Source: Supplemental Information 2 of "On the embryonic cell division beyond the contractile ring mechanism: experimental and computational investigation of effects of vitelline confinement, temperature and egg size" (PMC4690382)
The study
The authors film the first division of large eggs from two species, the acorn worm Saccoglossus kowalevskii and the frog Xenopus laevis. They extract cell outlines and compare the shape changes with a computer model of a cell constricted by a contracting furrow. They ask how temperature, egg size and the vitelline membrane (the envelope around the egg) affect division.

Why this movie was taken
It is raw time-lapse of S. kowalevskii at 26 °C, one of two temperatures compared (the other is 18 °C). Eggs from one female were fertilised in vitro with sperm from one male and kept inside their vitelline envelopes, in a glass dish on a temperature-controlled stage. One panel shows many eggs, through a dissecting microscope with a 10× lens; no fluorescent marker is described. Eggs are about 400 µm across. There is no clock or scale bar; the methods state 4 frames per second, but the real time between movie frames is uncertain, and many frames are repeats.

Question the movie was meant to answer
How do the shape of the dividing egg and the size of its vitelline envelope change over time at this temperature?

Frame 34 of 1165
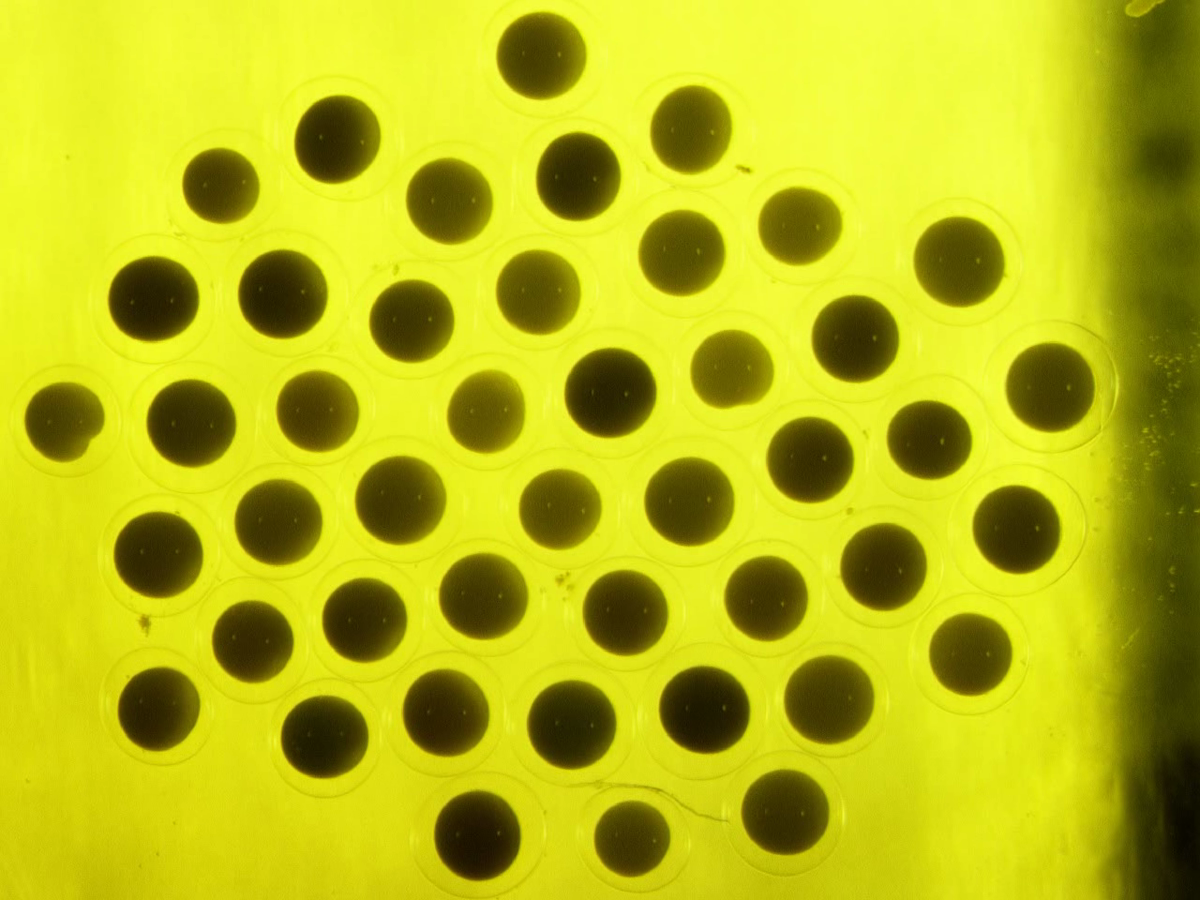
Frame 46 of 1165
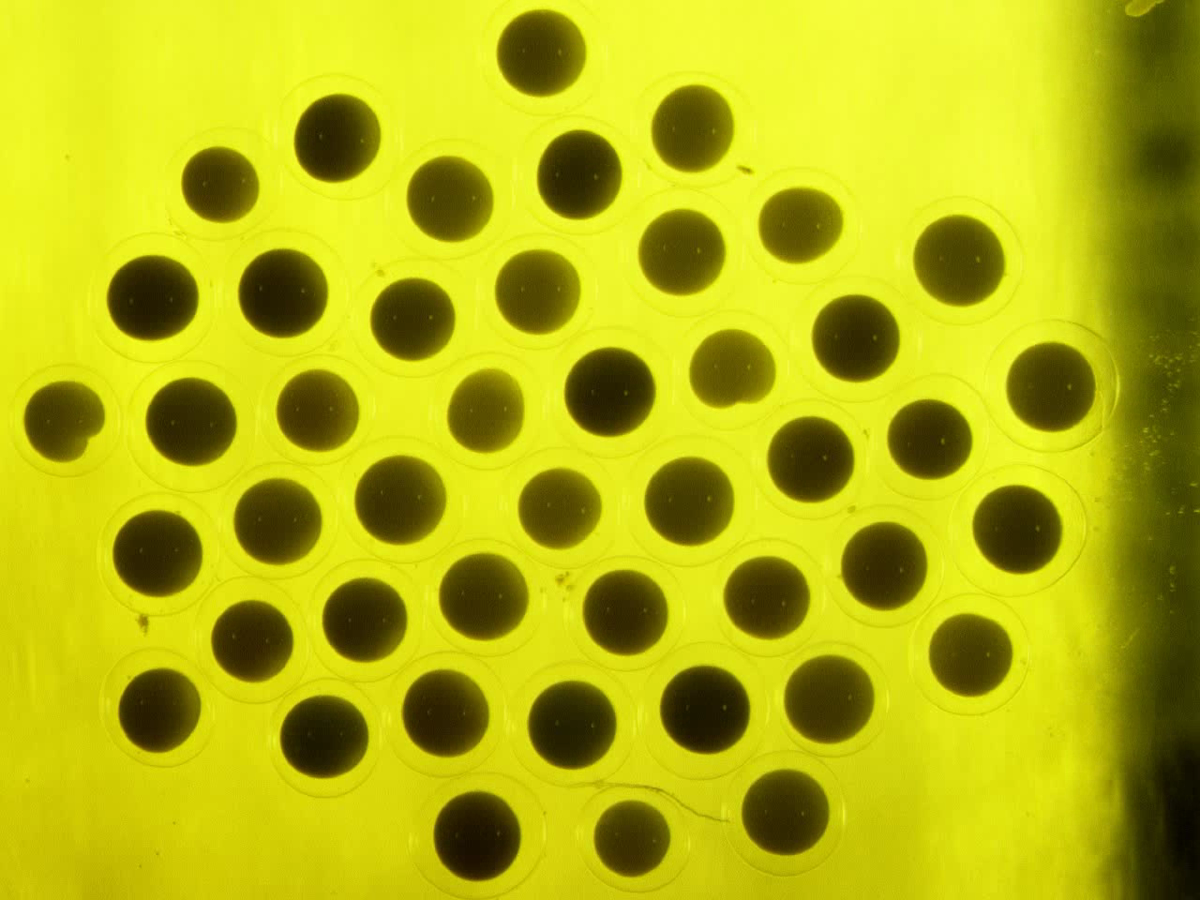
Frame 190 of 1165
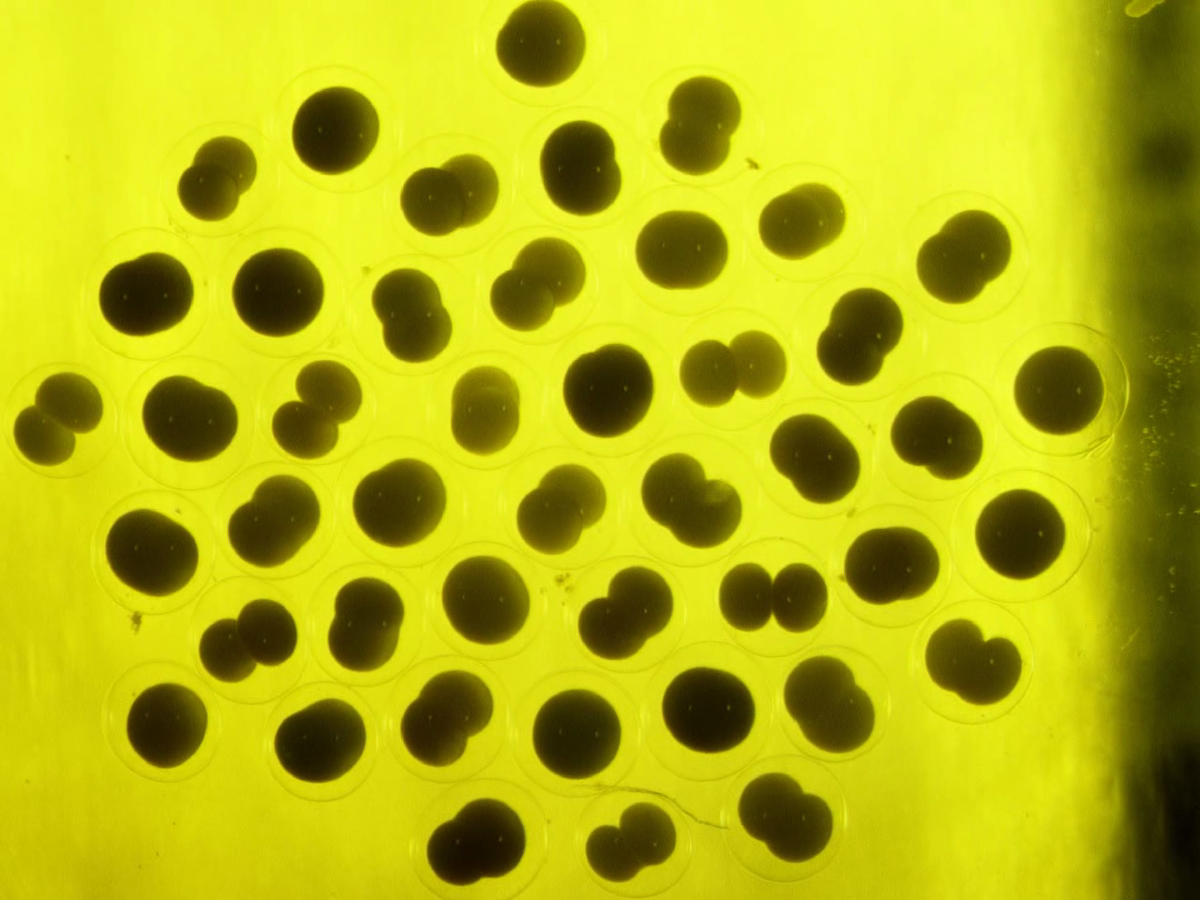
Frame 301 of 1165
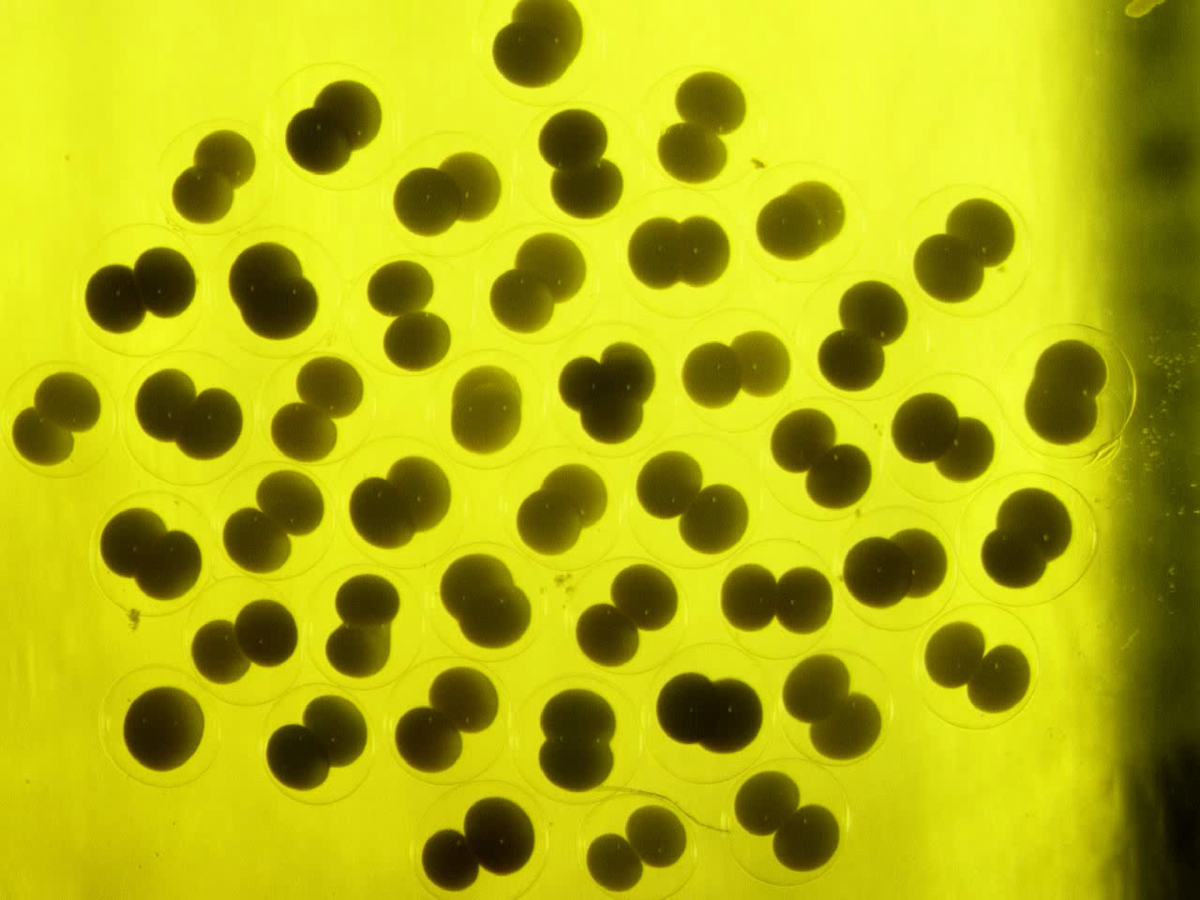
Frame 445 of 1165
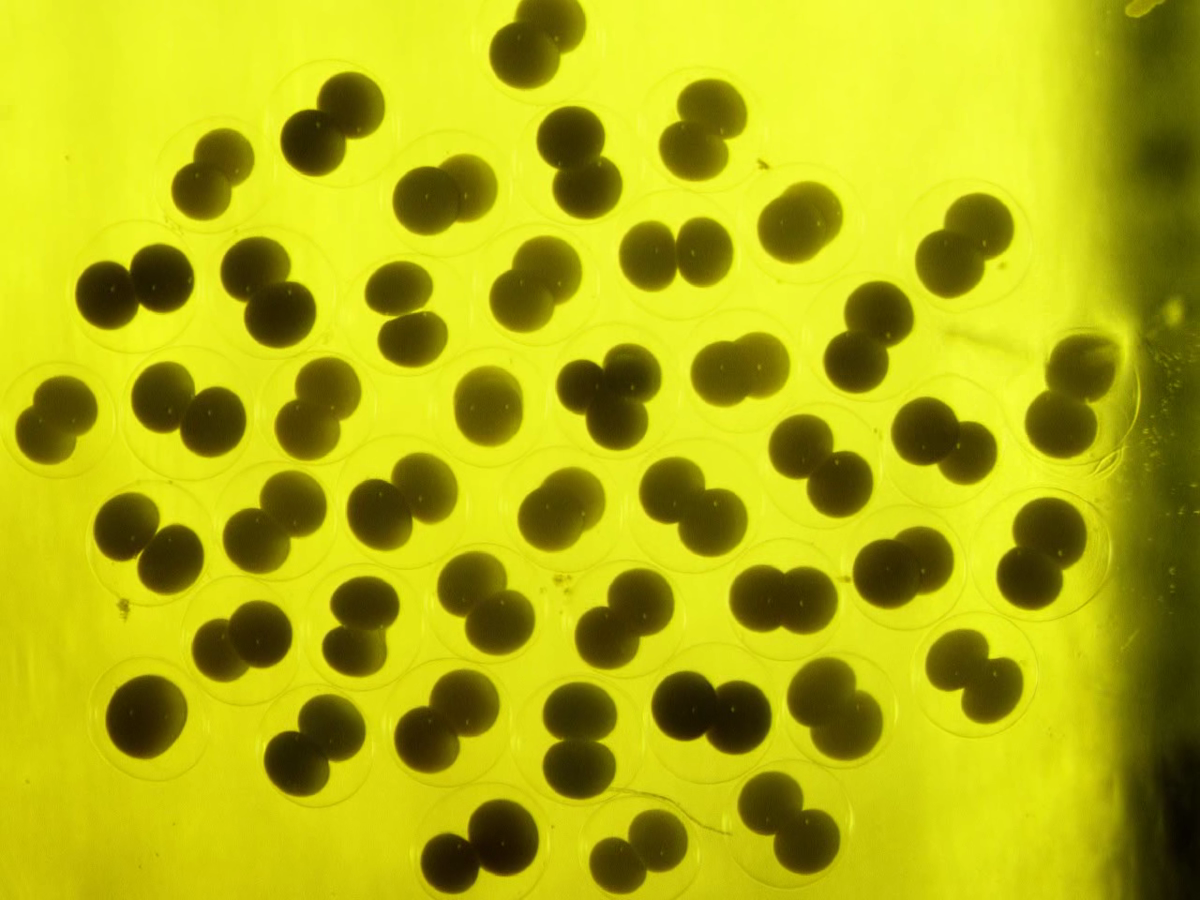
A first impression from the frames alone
Late embryos seem to run a slower cycle as well as start later: the spread in onset nearly doubles between first and second cleavage. On the contact sheets, first furrows appear from about frame 34 to about 270-300, and second furrows from about 732 to about 1131. The order is kept, but the spread grows from roughly 240-270 to roughly 400 frames. Leaders take about 700 frames between cleavages, while several dark laggards take about 800-890. Different fertilisation times alone would keep the spread constant. The widening fits embryo-specific clock rates, perhaps set by egg size, yolk or nuclear-to-cytoplasmic ratio. It weakens the summary's statement that embryos differ mainly in when they start. Onsets are read from frames about 33 apart, so the values are approximate. Slow cooling of the dish or uneven frame timing could also stretch late intervals.

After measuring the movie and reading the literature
Late acorn worm embryos also divide more slowly
Among acorn worm eggs filmed together, those that start their first division late also tend to take about 8 to 9% longer to reach the second, so the group drifts further out of step; why is not settled, though slow eggs tend to be darker or tan.

Acorn worm eggs that begin dividing late also take longer to reach the second division, at least in this 26 °C film. What makes them slow is untested.

I scored both furrow onsets in 40 normally dividing eggs of 45 tracked, first in time order, then blind from shuffled, rotated strips. Blind, the spread of onsets grows from SD 65 to 96 frames and range 272 to 376. Second onset regressed on first has slope 1.38 (1.20-1.58), where pure delay predicts 1. Ten of the 13 latest eggs but 1 of the 13 earliest exceed the median interval; third by third the mean is 740, 774 and 803 frames. 'Nearly doubles' overstates a 1.4- to 1.5-fold widening. Open scoring had inflated the slope to 1.47. A fully automatic marker agrees in spread (ratio 1.34, 1.08-1.62), but its slope, 1.15 (0.87-1.45), does not exclude 1.

Drift of the shared clock cannot be directly excluded, since there are no timestamps. Exposures arrive evenly in the file and the Methods state 0.2 °C stability. I had thought that eggs starting together yet differing in interval ruled drift out; blind, that difference shrinks nearly to scoring error and its link to darkness is lost (rho 0.36, p=0.25, n=12). What remains is that, across all 40 eggs, opacity adds to interval at fixed onset (p=0.006 blind). I give drift about 15%.

At 18 °C the pooled result repeats (slope 1.22, 1.13-1.31, n=58), but not within the 41 pale eggs (0.86, 0.67-1.08). Seventeen tan eggs start later with almost no overlap and have longer intervals, 829 against 784 frames. With colour in the model the slope is 0.97. There the widening is mainly between two egg classes. This scoring was not blind, and the class cut was made after seeing the data.

Egg size, one of the first reader's suggestions, is not supported: no effect at fixed onset at 26 °C, no correlation at 18 °C.

So: late eggs with longer intervals are seen; egg-specific tempo is the likelier reading (0.75); opacity or colour is an association that could mark yolk, maturity, health or a separate batch; a single proportional rate per egg is inference only.

The paper rescales each first cleavage to dimensionless time and reports none of this in the text and figures I read. The nearest opened work, on worm larvae, runs the same test at later stages and gives the same warning about temperature. A modest new case of a known kind.

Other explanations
Global drift (cooling or stretching frame interval). For: no timestamps; predicts slope above 1; the same-start test against it is no longer clear. Against: stated 0.2 °C stability; constant exposure cadence in the file; opacity adds to interval at fixed onset (p=0.006 blind); 18 °C pale eggs show no stretch though tan eggs in the same film do, although tan eggs also lie later. About 15%.
Pure delay. Rejected for pooled eggs at 26 °C (blind 1.20-1.58); not rejected for 41 pale eggs at 18 °C. Under 5% at 26 °C.
Two egg classes (colour, maturity, separate batches) with different start and cycle length. At 18 °C, with class in the model, slope 0.97 (0.80-1.15) and class shift 50 frames, p=0.002. The class cut was chosen after seeing the histogram, and class is nearly confounded with onset. At 26 °C slope remains 1.38 and 1.42 in pale and dark halves (open scoring). About 45%; a variant of intrinsic tempo.
Egg size or nuclear-to-cytoplasmic ratio. At 26 °C diameter correlates with onset (0.68) and interval (0.51), but not with interval at fixed onset (0.10, p=0.54); at 18 °C no correlation (-0.12, -0.04), with cruder diameters. About 10%.
Poor egg health. Obviously abnormal eggs were excluded; sublethal quality is open and could be what opacity marks.
Scoring bias. Present but small: onset 2 scored blind tends to be earlier in late eggs (first 20: rho -0.46, p=0.04; all 40: -0.27, p=0.10); slope falls from 1.47 to 1.38. Sole cause: under 5%.

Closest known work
Nearest opened: PMC9047341, C. elegans larvae. Same test, whether individual stage durations scale together; it finds this only for late stages and warns that small temperature differences between runs can mimic scaling. It cites Filina 2022 for temporal scaling (not opened). What is left as new here: the first two embryonic cleavages, a hemichordate, and the association with egg opacity or colour.
PMC10930457 (opened at search terms): pig embryos; early first cleavage predicts success. Late first cleavage marks a different embryo; the passages read give no second-on-first regression.
PMC4081662 (opened at search terms): S. kowalevskii development; passages found start at 8 h and give no early timing variation.
PMC9170734 (abstract only): growth rate coupled to developmental tempo in C. elegans. PMC3131289 (abstract only): asynchrony within medaka embryos, not between siblings.
Searches 21, 30, 31 found no hemichordate or egg-colour case; older work such as Colwin and Colwin was not reachable.

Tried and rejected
Same-start test as proof against clock drift: failed blind rescoring, withdrawn as decisive. Mixing blind and open onsets (slope 1.27, 1.08-1.47) is biased by the 24-frame offset and was replaced by full blind scoring. Automatic aspect 0.85 onset is noisy for eggs dividing towards the camera (r=0.74); deepest-furrow time is loose (r=0.67). At 18 °C, same-start groups: onset 226-262, n=17, interval SD 19, about the scoring error; onset 181-190, n=10, 705-842. Early 18 °C eggs alone slope 0.82 (0.61-1.06). Red/green ratio at 26 °C uninformative; quadratic term p=0.80. Egg size as driver not supported. 18 °C scoring was not blinded, with 18-27 frame steps. Whether the two movies share a female is unclear, so their slopes are not compared as a temperature effect. Third cleavage is not filmed.

